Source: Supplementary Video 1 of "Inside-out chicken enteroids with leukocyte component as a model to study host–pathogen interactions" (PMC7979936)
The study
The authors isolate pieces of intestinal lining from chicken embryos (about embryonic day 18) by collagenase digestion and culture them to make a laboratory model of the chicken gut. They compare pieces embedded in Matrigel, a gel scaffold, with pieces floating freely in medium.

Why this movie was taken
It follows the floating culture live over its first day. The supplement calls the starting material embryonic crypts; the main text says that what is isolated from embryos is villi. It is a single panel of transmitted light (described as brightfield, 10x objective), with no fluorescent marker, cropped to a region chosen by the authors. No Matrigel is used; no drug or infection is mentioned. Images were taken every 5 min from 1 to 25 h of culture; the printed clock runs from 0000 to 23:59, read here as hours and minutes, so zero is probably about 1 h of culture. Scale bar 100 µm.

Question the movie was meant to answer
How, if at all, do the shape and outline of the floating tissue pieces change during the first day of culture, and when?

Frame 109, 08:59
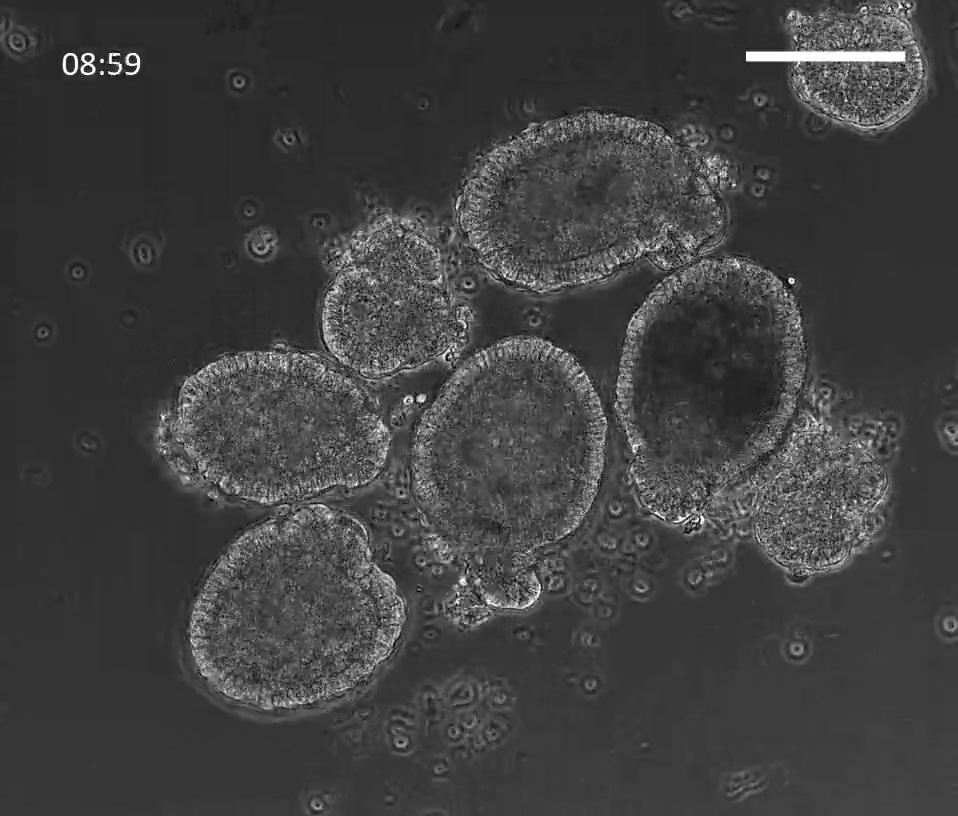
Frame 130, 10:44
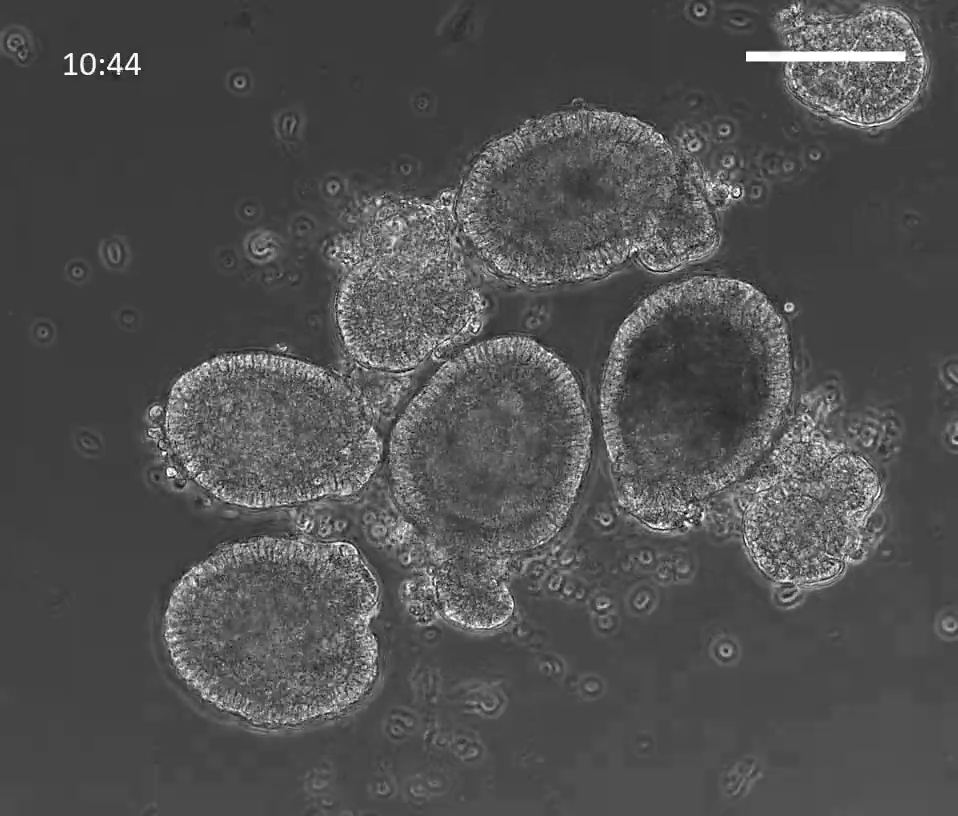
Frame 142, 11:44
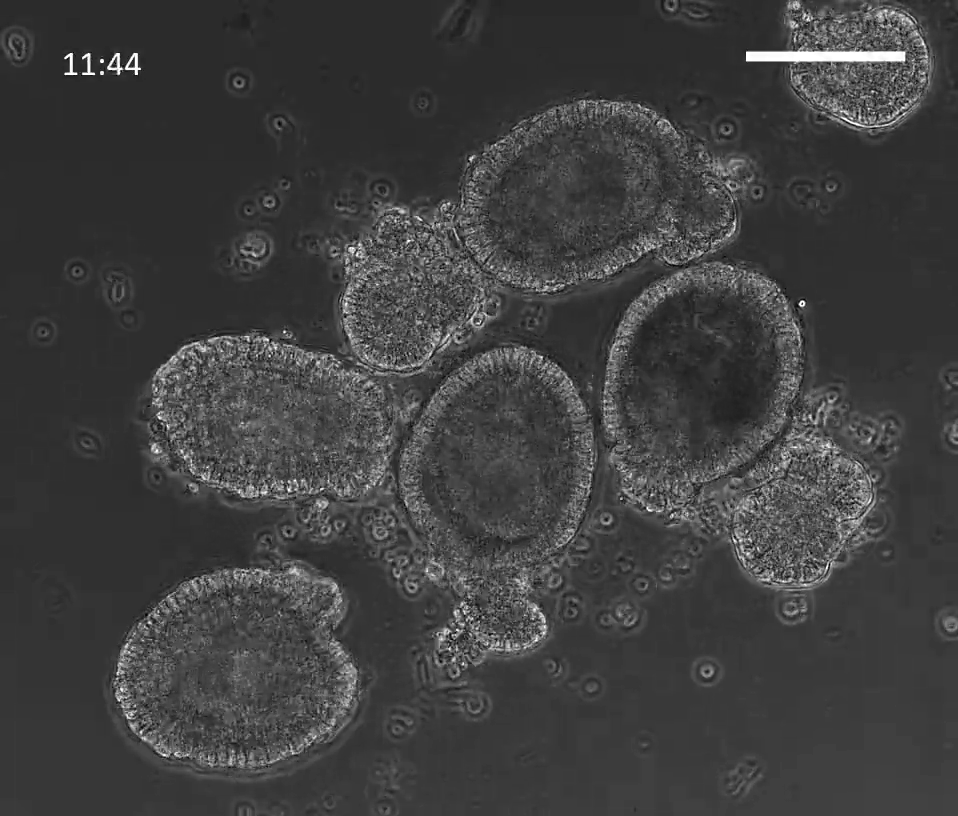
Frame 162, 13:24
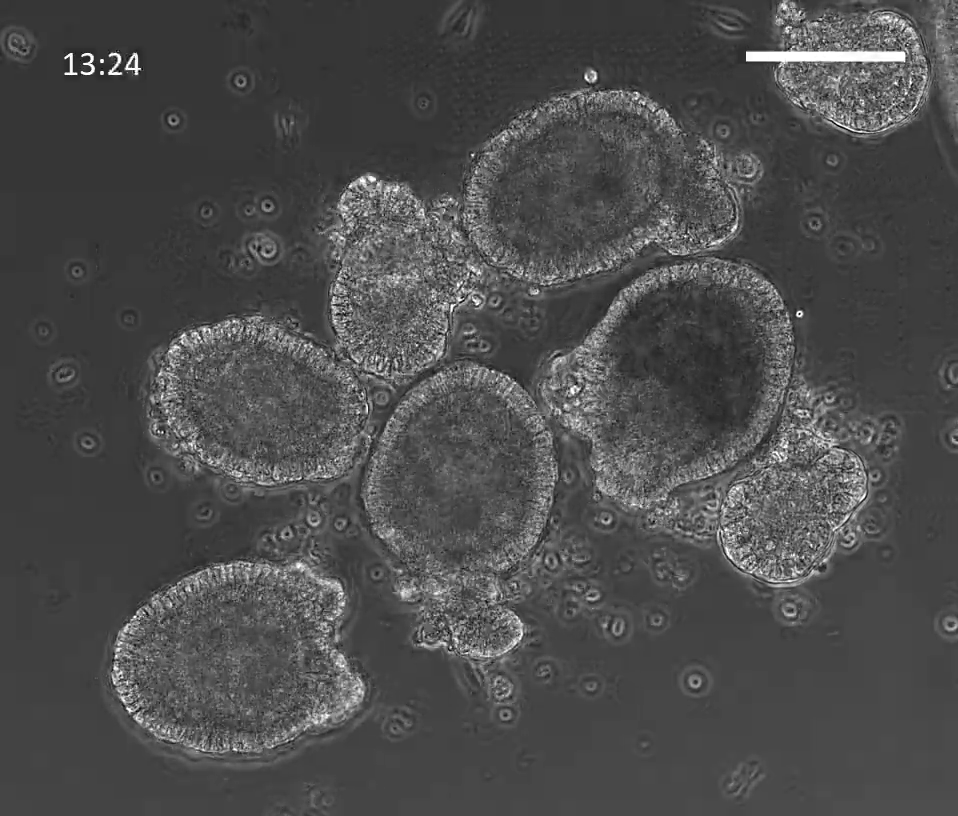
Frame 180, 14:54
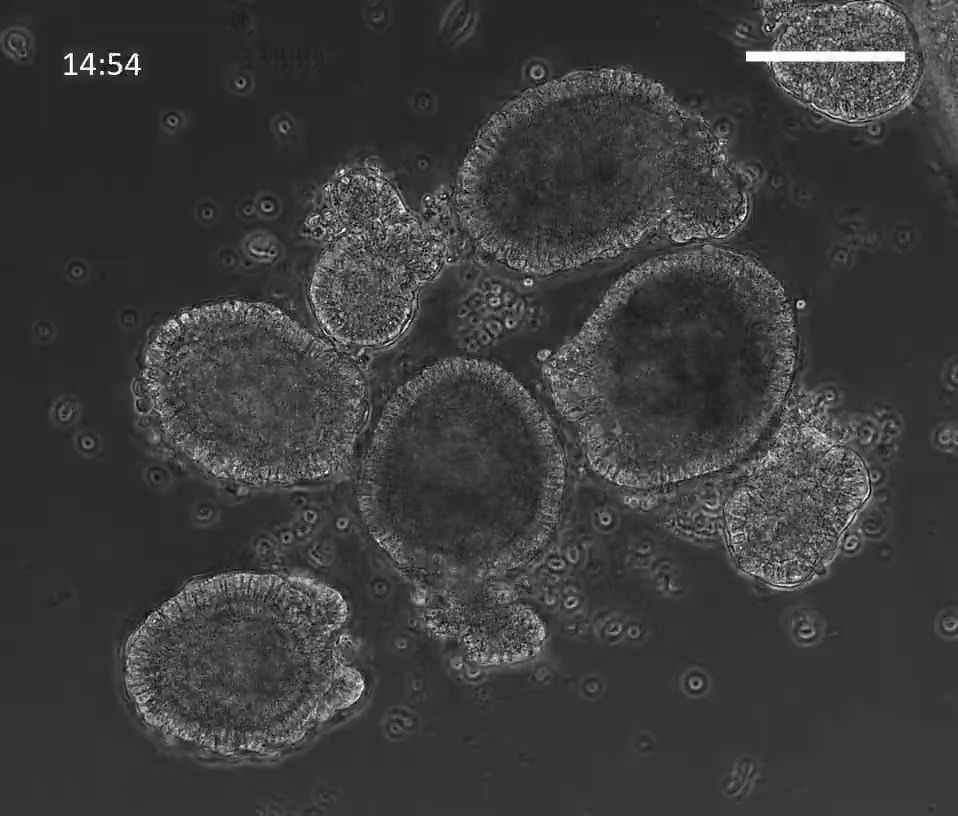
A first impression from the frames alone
Lobes arise at wound ends and not at intact domes. Frames: the bell-shaped fragment's paired lobes, the longest fragment's side lobe, the central fragment's knob and the small piece's cap all sit at ragged or torn ends. The palisaded domes stay smooth and produce no comparable outpocketing. Established: in the developing gut, proliferating progenitors concentrate at villus bases, which is also where pieces tear away. Inference: what is called budding could be progenitor-driven growth from the base, or edge curling and pinching during wound closure. The consistent site makes this separable and affects how bud counts should be read.

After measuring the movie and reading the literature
Some gut pieces bud beside their torn end
In one movie of floating chick gut pieces, 2 of 5 pieces with a recognisable torn end made new lobes next to it (one clearly, one partly) and none budded from its rounded tip, but two other "buds" were there from the start, one torn end never budded, and the paper's own figure already stars the three main ends from the first hour.

A chick villus fragment has a smooth palisaded tip and an open end where it tore from the gut wall. The first reader proposed that lobes arise at torn ends and not on domes. What speaks against it comes first: only 2 of 5 pieces with a recognisable torn end made a new lobe there, one of them only in part. The tests that would show the cause (division inhibitor, labelled rim cells, many pieces in 3D) cannot be run on this single brightfield movie, and no second movie exists.

The bell-shaped piece is the one clear case. Its scalloped rim can be followed by eye while it turns and rounds up. A notch holding shed cells appears there at about 06:00-06:34, before the reader's start frame, and two smooth lobes rise on either side. By frames 245-256 they occupy about 85 degrees of outline and the rest bears none. The lobes flank the wound rather than grow from the debris. In the longest piece the lobe ends up at the torn end but begins as a crease half-way along an intact flank.

The central knob was a tail at frame 1, and the small piece's cap was there too. The left piece's torn end is drawn in by frame 78 and never buds. The dark piece throws out a ragged mass on a flank that had looked intact, perhaps a hidden rim rolling into view. No dome apex formed a lobe (0 of 5). My outline test does not confirm the location: lobe exceeds dome in 10 of 12 frames but flanks in only 5 of 12; automatic rotation tracking failed late.

My preferred reading for the bell, an inference, is edge folding during wound closure, later filled by division. Related papers report self-repair of sheared villi and closure within hours. Growth from progenitors remains possible, since buds contain EdU-positive cells at 14 h; but late chick embryos express Ki67 along the whole villus, so confinement to villus bases is not established at this age.

The source figure removes most of the novelty. Fig. 1e is this movie with stars on these same three ends at 1 h and on their lobes later. The passages read do not say "torn end" or measure position, and later enteroids bear buds around much of the outline. One practical point stands, from 2 pieces: tails and caps present at the start can be counted as buds, so first-day bud counts should be scored against the starting outline.

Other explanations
(a) Base-progenitor growth alone, about 20%. For: EdU and SOX9 in bud epithelium; Olfm4 restricted to rudimentary crypts and PCNA in lower villus in cited work. Against: Ki67 and Lgr5 transcripts lie along late-embryo chick villi and become crypt-restricted only after hatch, and the source cites multiple proliferation sites along the villi, so the reader's "established" premise is too strong; early creasing. Untested here.
(b) Pre-existing shape (tails and attached fragments revealed as the body rounds), about 20%. Best account of the central knob and small cap; does not explain the bell's two lobes well, though its rim was already scalloped at frame 1.
(c) Viewing artefact (rolling, focus, 2D outline), about 5%. May explain the dark piece.
(d) Chance in placement: even if the three starred pieces all agreed at 1/2 each, p = 0.125, and they were picked after looking; with the left and dark pieces counted there is no statistical support.

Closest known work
Nearest: PMC7979936 (source, opened), same movie, same three ends starred; what is left as new is only the unstated reading that the starred ends are torn ends and that the bell's two lobes flank the tear. PMC7275437 (opened, passages): sheared ends of chicken villi self-repair into spherical enteroids overnight; budding with EGF/IGF-1; no bud position in passages read. PMC7873109 (opened, passages): same self-repair, thymosin beta-4; no bud position. PMC9933378 (opened, passages): rapid closure of villus fragments within hours, then multiple buds by day 1; no position in passages read. PMC9929584 (opened, passages): late-embryo chick proliferation along the whole villus. PMC6021282 and PMC10692292 seen in search listings only, not opened.

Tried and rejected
Rigid tracking of rotation recovered synthetic turns of 0, 2, 4 and 8 deg within 0.1 deg but missed the bell's obvious turn between frames 214 and 256, so its angles are not used and position was followed by eye. Whole-cluster watershed merged touching pieces. The radial outline test was noisy, favoured lobe over dome in 10 of 12 frames but over flanks in only 5 of 12, and is not counted as support. A first tracking script returned nothing.

